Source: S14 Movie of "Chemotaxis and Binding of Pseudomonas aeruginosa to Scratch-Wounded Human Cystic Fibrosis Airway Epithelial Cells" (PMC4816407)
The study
The authors grow human cystic fibrosis bronchial epithelial cells (CFBE41o-) as confluent layers on coverglasses, add P. aeruginosa, scratch the layer with a needle in the field of view, and film the bacteria. They compare normal bacteria with mutants in chemotaxis signalling, amino acid sensing, flagella or pili.

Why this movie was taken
It is the pilus mutant in a set of three strains (PAK-GFP, PAKΔfliC without flagellin, PAKΔpilA without pili). The bacteria are PAKΔpilA stained with Syto 11, a green fluorescent dye, shown here as bright objects in a single grey panel; about 2 bacteria were added per epithelial cell. The caption says the layer was wounded after 5 min. Confocal imaging, 20x objective, focused about 2-5 µm above the cell layer; the methods give one image every 20 s (60 frames here). No clock, label or scale bar is visible in the first and last frames, and no epithelial stain is stated for this movie.

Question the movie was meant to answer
How do bacteria without pili move and distribute over the epithelial layer before and after a scratch wound, and does this change with time?

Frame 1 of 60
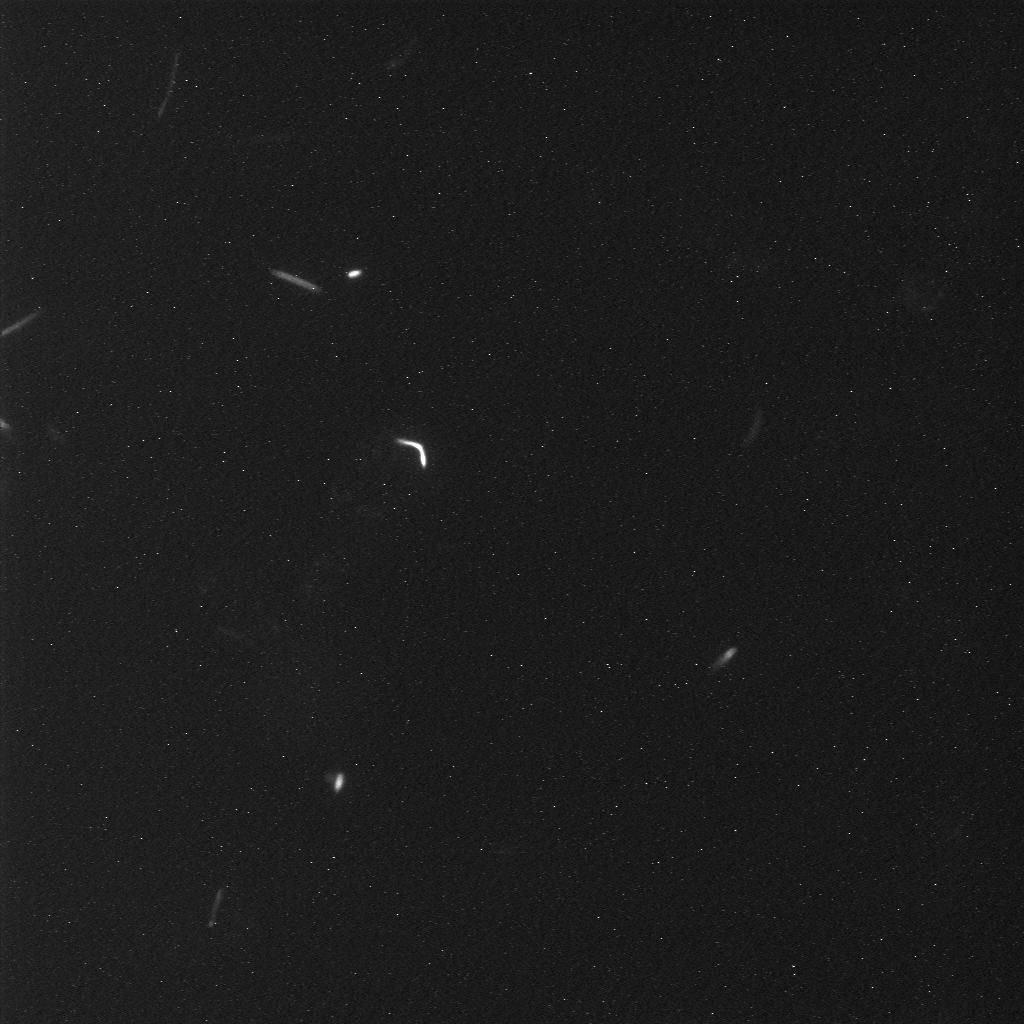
The system pairs a confluent layer of human cystic fibrosis airway cells with *P. aeruginosa* swimming just above it. Each bacterium normally has a single polar flagellum, which drives swimming, and retractable type IV pili, which pull it along surfaces by twitching and help it attach. PAKΔpilA lacks the pilin subunit and so has no pili, but it should keep its flagellum and chemotaxis machinery. Intact epithelium generally resists colonization, whereas damaged cells leak nutrients and expose basal surfaces and matrix. The scratch will therefore test whether bacteria without pili can still find the wound and gather there.

At this stage, before the wound, the bacteria are sparse and scattered, with no gathering at any site. Several appear as faint, thin streaks pointing in different directions, probably swimmers crossing the focal plane while the image was being collected. A few compact, brighter bodies are probably slower or briefly held bacteria, since a cell that stays put concentrates its Syto 11 signal. One bright, bent trace could be a swimmer turning, though a single frame cannot exclude an elongated cell or a chain. The pinpoint specks are probably detector noise, not bacteria. The epithelium is unseen, so its integrity is inferred from the protocol.

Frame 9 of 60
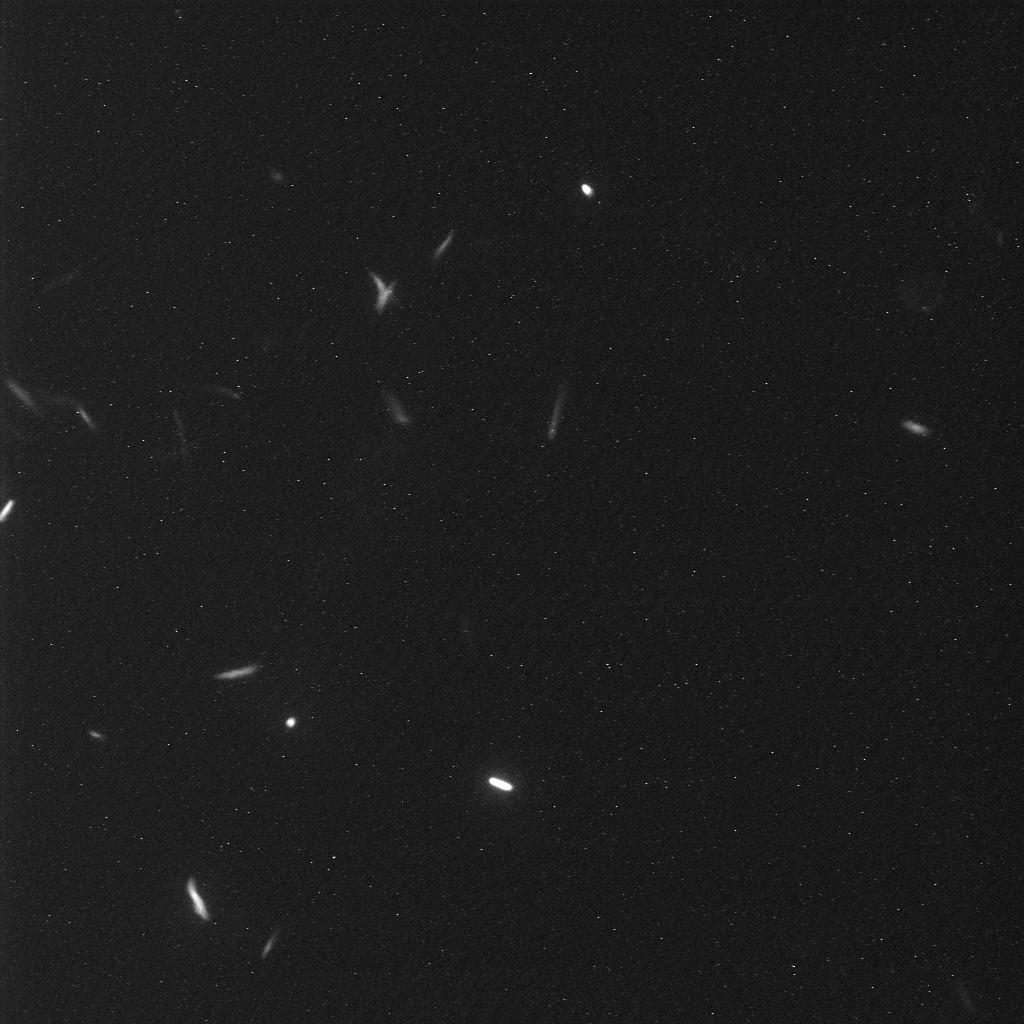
Before the wound, the pilus mutant shows two kinds of movement over the epithelium. Many bacteria swim, leaving faint streaks in varied directions that rarely recur at the same place 20 s later, which fits flagellar motility persisting without pili. Some streaks are bent or branched, possibly a bacterium reversing its flagellar motor during exposure, or two crossing. Several bright, compact bodies instead shift slowly in roughly the same direction. They are probably weakly motile or non-motile bacteria carried by gentle flow.

The bright bent body kept its place and shape for about 140 s, then vanished by this frame. It was therefore not a turning swimmer, as I had suggested, but probably a held elongated cell, chain or stained fragment that detached or left focus. If bacterial, it was held without pili, perhaps by its flagellum or other adhesins. Bacterial numbers fluctuate but no gathering builds up, giving a pre-wound baseline of roaming with little lasting attachment in this plane.

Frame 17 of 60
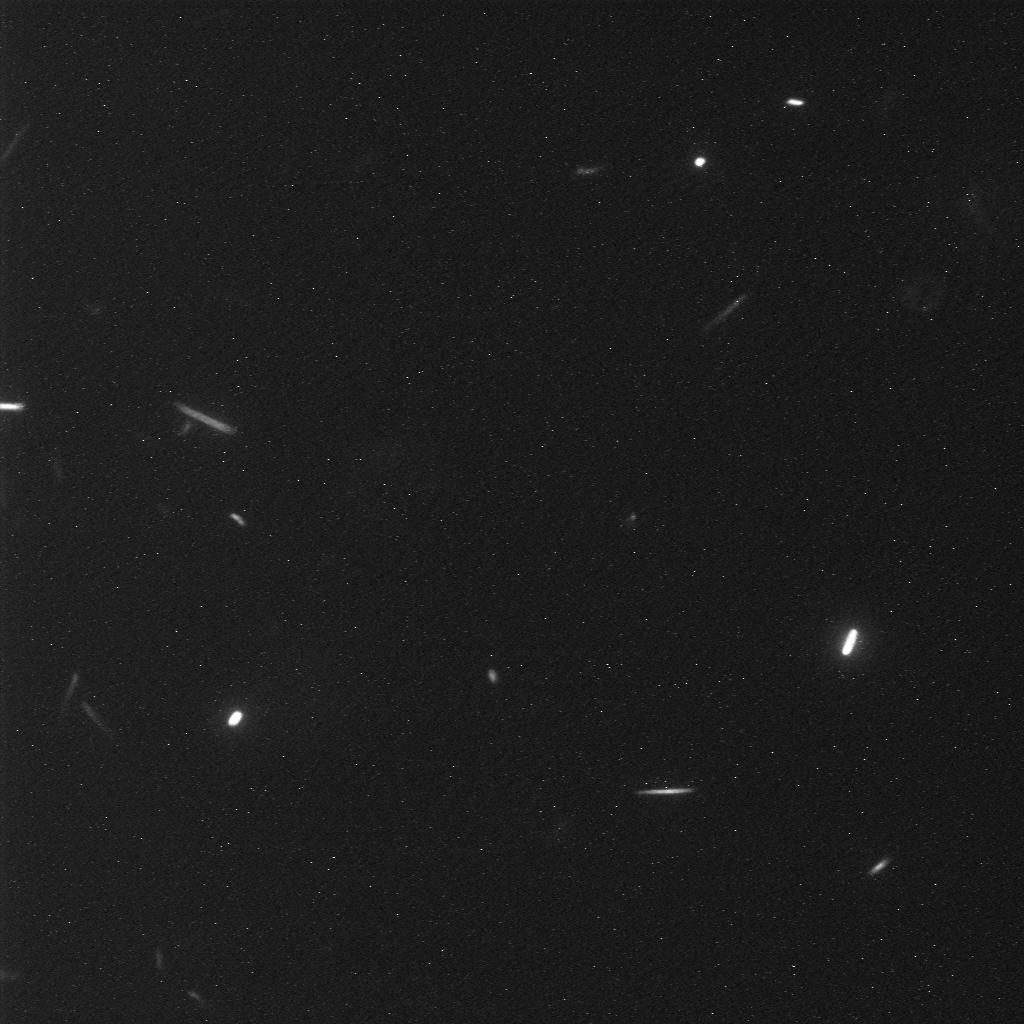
The pilus mutant is still roaming over the layer without gathering, and its two populations now separate more clearly. Swimmers appear as brief streaks in varied directions, consistent with flagella driving them through the focal plane. The compact bright bacteria are instead carried along: one thick rod and several smaller bodies, far apart, travel the same way at a fairly steady pace. The rod crosses about a third of the field in 160 s, changing its orientation and looking nearly end-on at one point. This shared drift with tumbling strengthens the earlier reading of passive transport, probably by slow flow in the medium, rather than surface crawling or chemotaxis.

By the caption's timing the scratch should have come about 20 s ago, but no needle, wound edge or jump in the drift is visible. If the wound has been made, the bacteria show no attraction yet; leaked nutrients may need longer to spread and draw in swimmers, or the scratch may come later than stated.

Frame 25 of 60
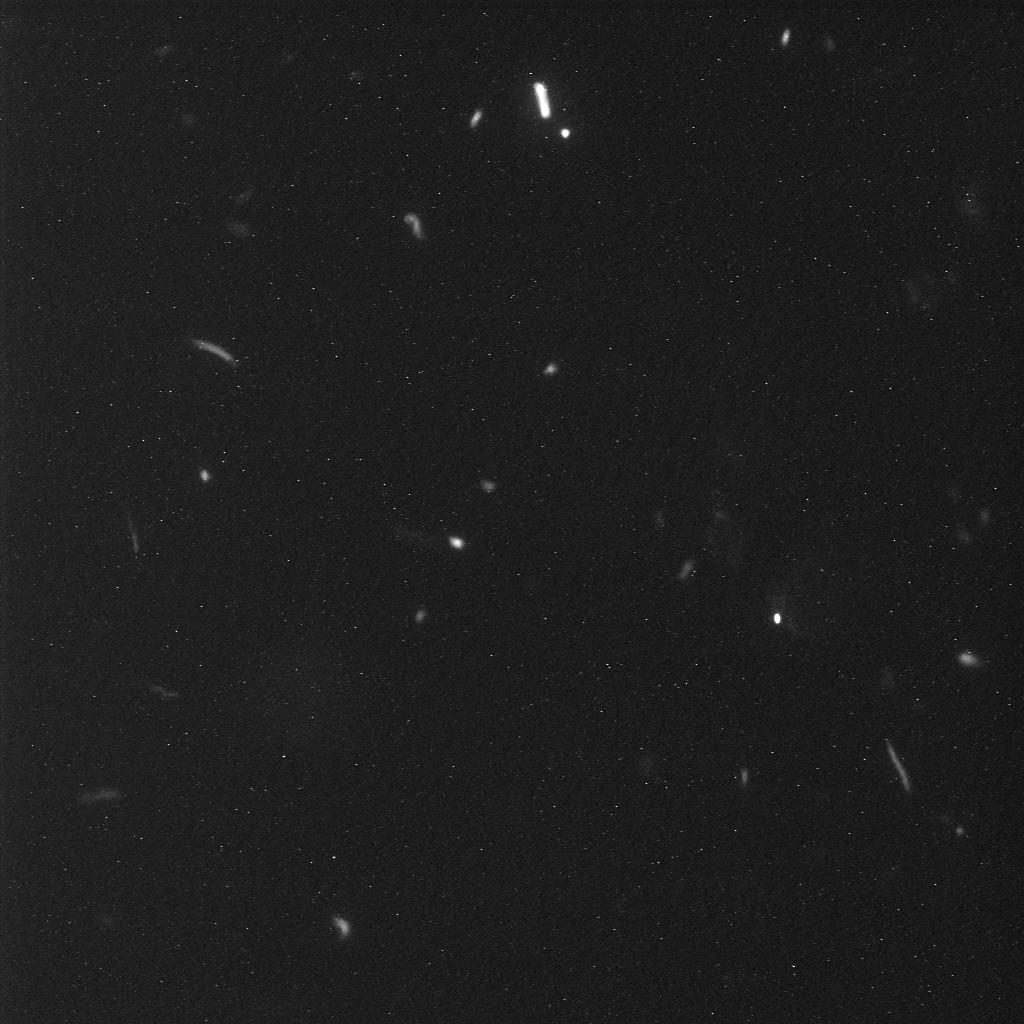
The gentle shared flow carrying the non-swimming bacteria breaks down late in this interval, and the layer beneath changes with it. The thick rod and several compact bodies keep drifting together until about 7 min, with the rod slowing at the edge of the field. By 7 min 40 s most of them can no longer be matched, and a different bright rod and small body lie elsewhere. Between 7 min 20 s and 7 min 40 s, a faint stationary haze that had marked one part of the layer since the start disappears, and new faint, rounded outlines appear on the other side. Both are probably dyed epithelial cells, so the needle probably scratched the layer here, over two minutes later than the stated 5 min. A focus shift could contribute, although another rounded outline near the field's edge keeps its place; no needle or wound edge is visible.

The pilus mutant still swims, leaving scattered straight and curved streaks, and many bacteria appear as short or hooked marks, perhaps slower swimmers, turning cells or cells crossing the plane steeply. Their number has risen by about half over this interval, but they stay spread across the field, so there is still no sign of chemotaxis toward a wound or lasting attachment.

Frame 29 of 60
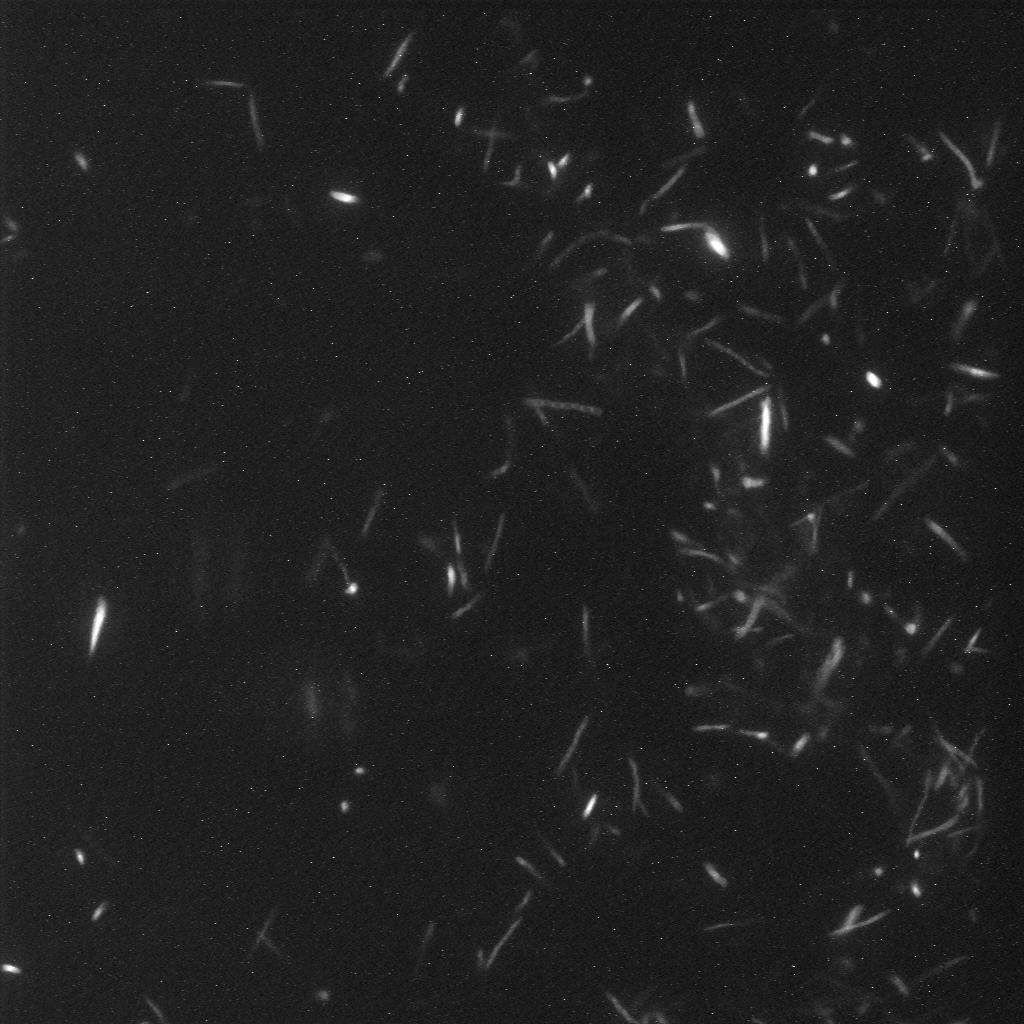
The pilus mutant now gathers densely over one side of the layer, the first accumulation in this movie. Bodies in the plane roughly double from about 70 at 8 min 20 s to 135 at 9 min, across most of the field; within the next 20 s one half nearly doubles again while the other does not change. One compact body lingers on a faint stationary outline early in this interval, and the later crowd thickens around these outlines. Streaks point in many directions, and several form V shapes, probably motor reversals, so these bacteria are still swimming, and pili are not needed to concentrate here.

The scratch was probably made about 100 s ago, when the faint outlines changed. Damaged epithelial cells would leak amino acids and other attractants, and chemotaxis would keep swimmers near the source. The delay fits a wound response: in the paper's PAK-GFP movie, bacteria with pili rise about eightfold within 100 s of a similar change in the layer. Needle-driven flow or a tilted focal plane could still contribute. Faint, repeated vertical smears on the sparse side are probably bodies far out of focus, copied by the optics. With no wound edge visible, persistence will be the better test.

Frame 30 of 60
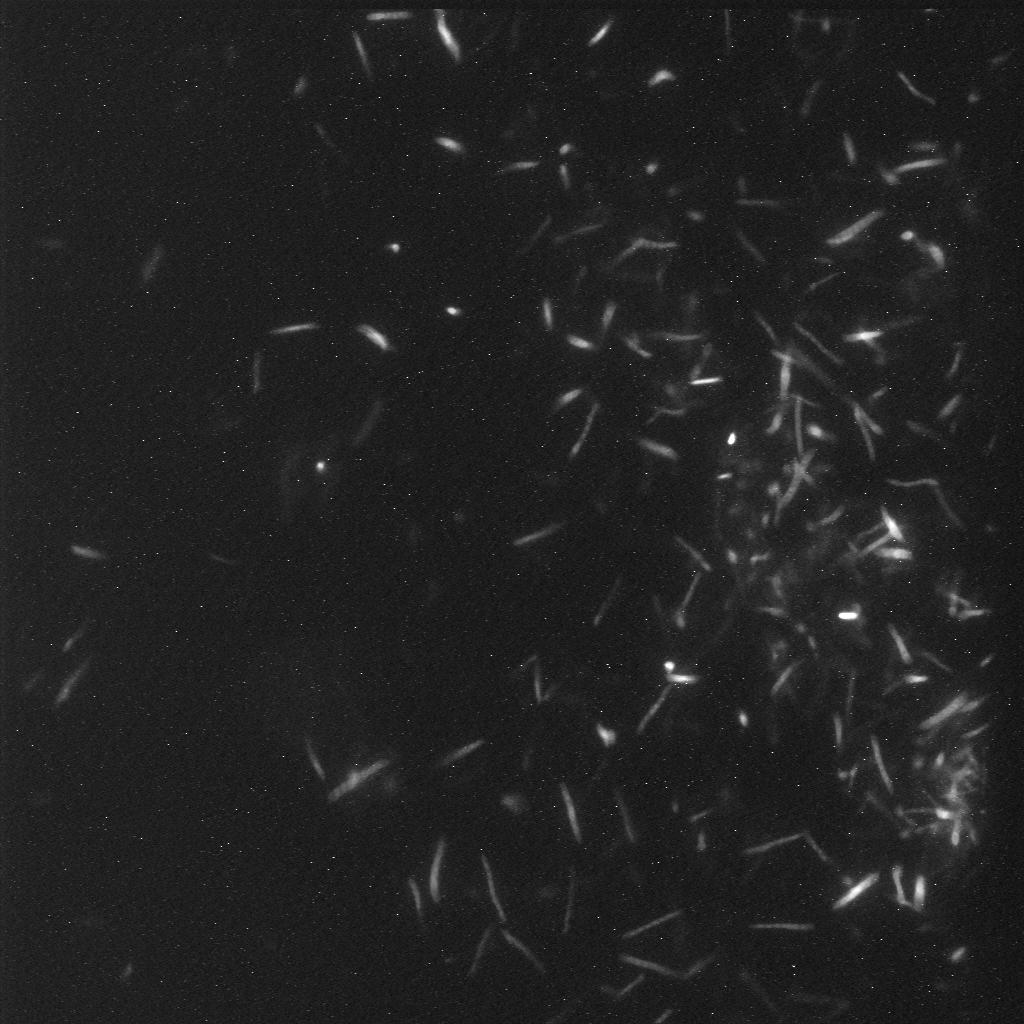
The crowd of pilus mutants persists over the same side of the layer and begins to resolve into local hotspots. The tangle near the edge of the field is still there 20 s later and looks denser, with short, hooked and crossing tracks, while a second patch of small, dim bodies fills in within the crowd. Almost none of the individual streaks recur, so the gathering is kept up by swimmers entering, turning and leaving rather than by stable attachment.

This persistence modestly favours chemotaxis: nutrients leaking from damaged cells would probably hold swimmers near each source. In other work, P. aeruginosa reverses less often while swimming up an attractant gradient and more often while swimming down it (PMC4817248). The dim bodies may be slower bacteria, cells swimming steeply through the plane, or stained debris. The bright compact bodies cannot be matched confidently between frames, so fluid disturbance may still contribute. The other side stays sparse, and one striped smear there is probably another body far out of focus. The wound itself remains unseen.

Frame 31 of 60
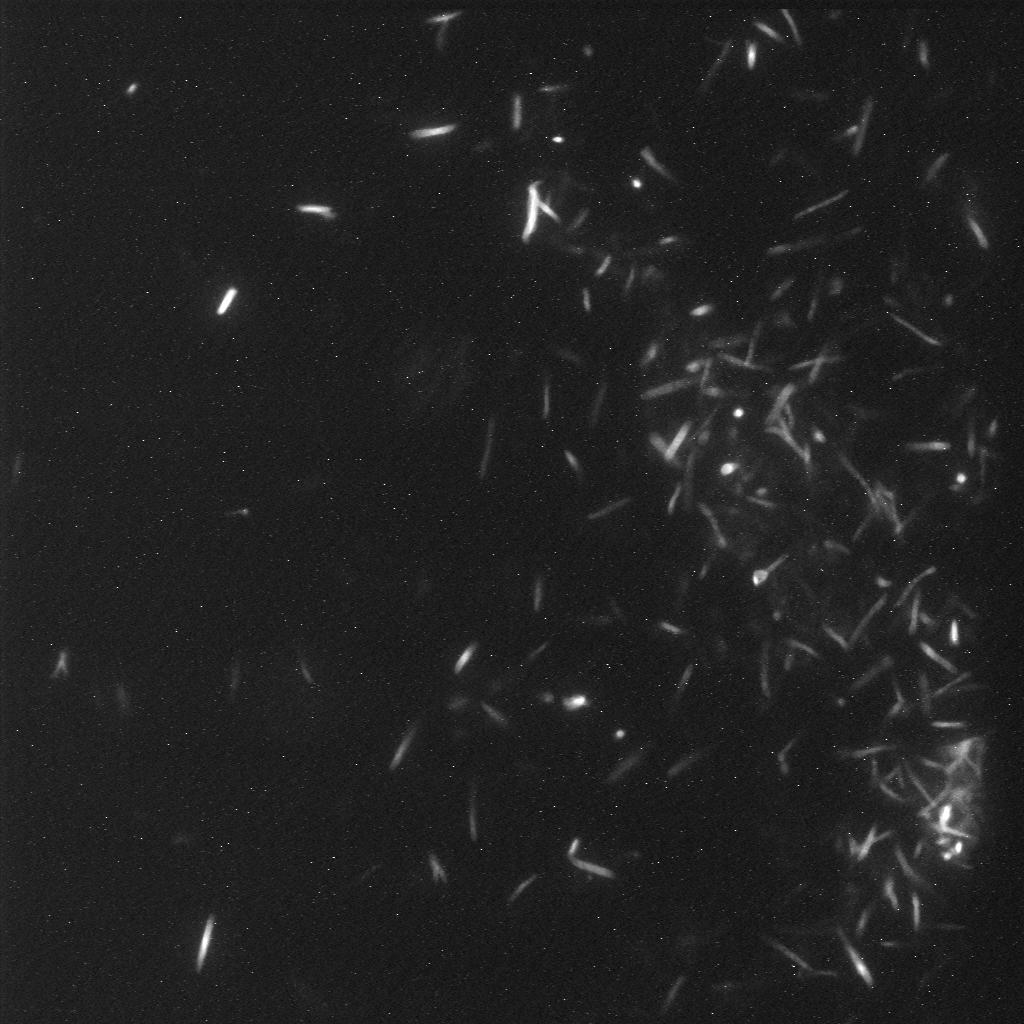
The hotspot near the edge of the field tightens, as pilus mutants keep crowding into the same small region after another 20 s. Crossing and hooked tracks fill it, and several bright, compact bodies now sit in or beside it that were not there before. These could be bacteria that have slowed or been caught on damaged cells, perhaps by the flagellum or other adhesins, but one frame cannot separate capture from bacteria just passing through.

The second patch is still busy but looser. Most of its small, dim bodies cannot be matched, and longer, crossing and V-shaped tracks now occupy the area, so I favour transient swimmers there over fixed, stained debris.

The far side remains sparse. Two separate foci, with swimmers still pointing in all directions, are easier to explain by local attractant sources, probably leaking cells, than by one flow sweeping bacteria across. The mutant's flagella and chemotaxis would suffice for this, though the wound remains unseen.

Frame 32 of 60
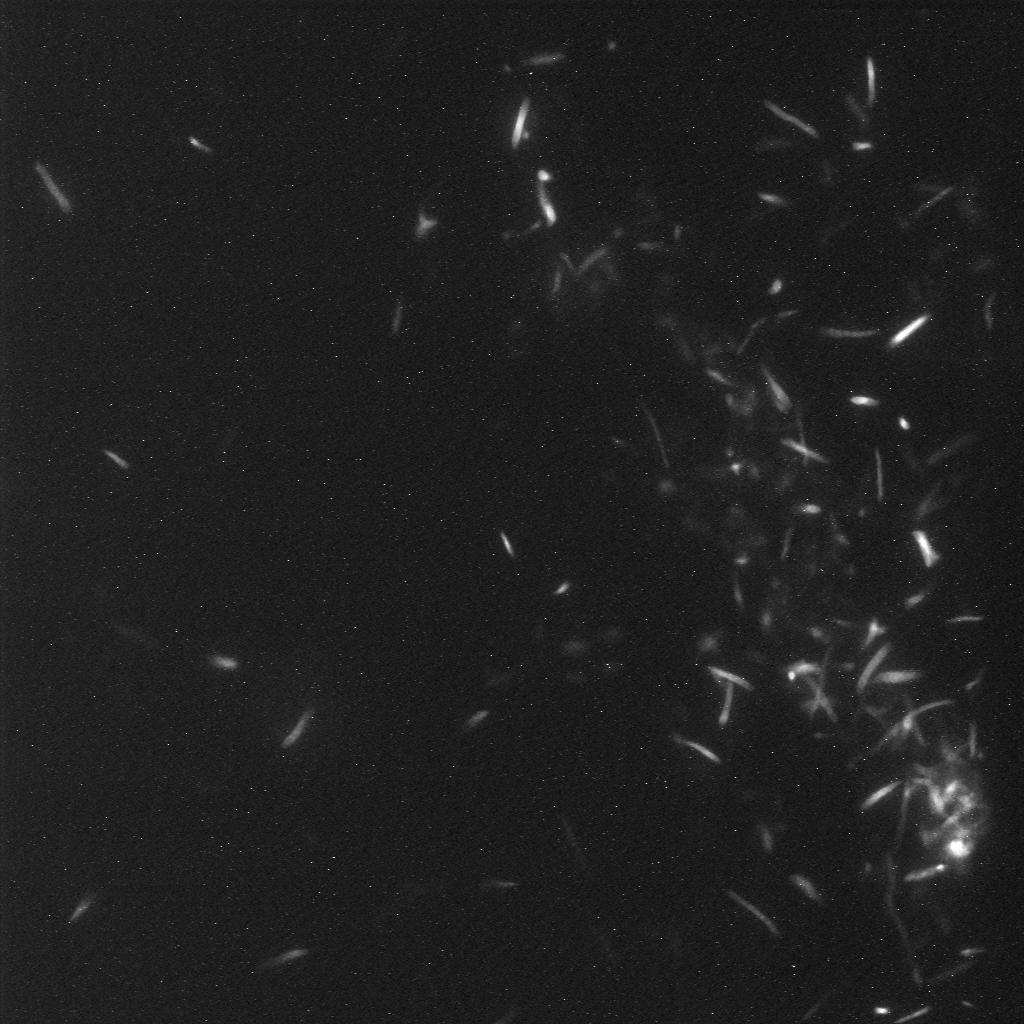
The pilus mutant is now concentrating most strongly at the edge hotspot, while the second patch loses many of its swimmers. In the hotspot, a bright, rounded mass has formed within 20 s where compact bodies sat before, with bent and crossing tracks still packed beside it. This modestly supports bacteria being caught at one spot, perhaps on a damaged cell, by means other than pili. Syto 11 binds nucleic acids, however, so leftover dye staining DNA in a dying epithelial cell could also contribute.

In the second patch, long tracks thin out and small, blurred bodies are again visible. These may be bacteria closer to the cell surface, below the focal plane, so my preference for transient swimmers alone was too firm; a small focus change is also possible. A long, thin, curved trace beside the hotspot is probably a fast swimmer's path, though a stained thread cannot be excluded. The far side stays sparse, so the accumulation remains local.

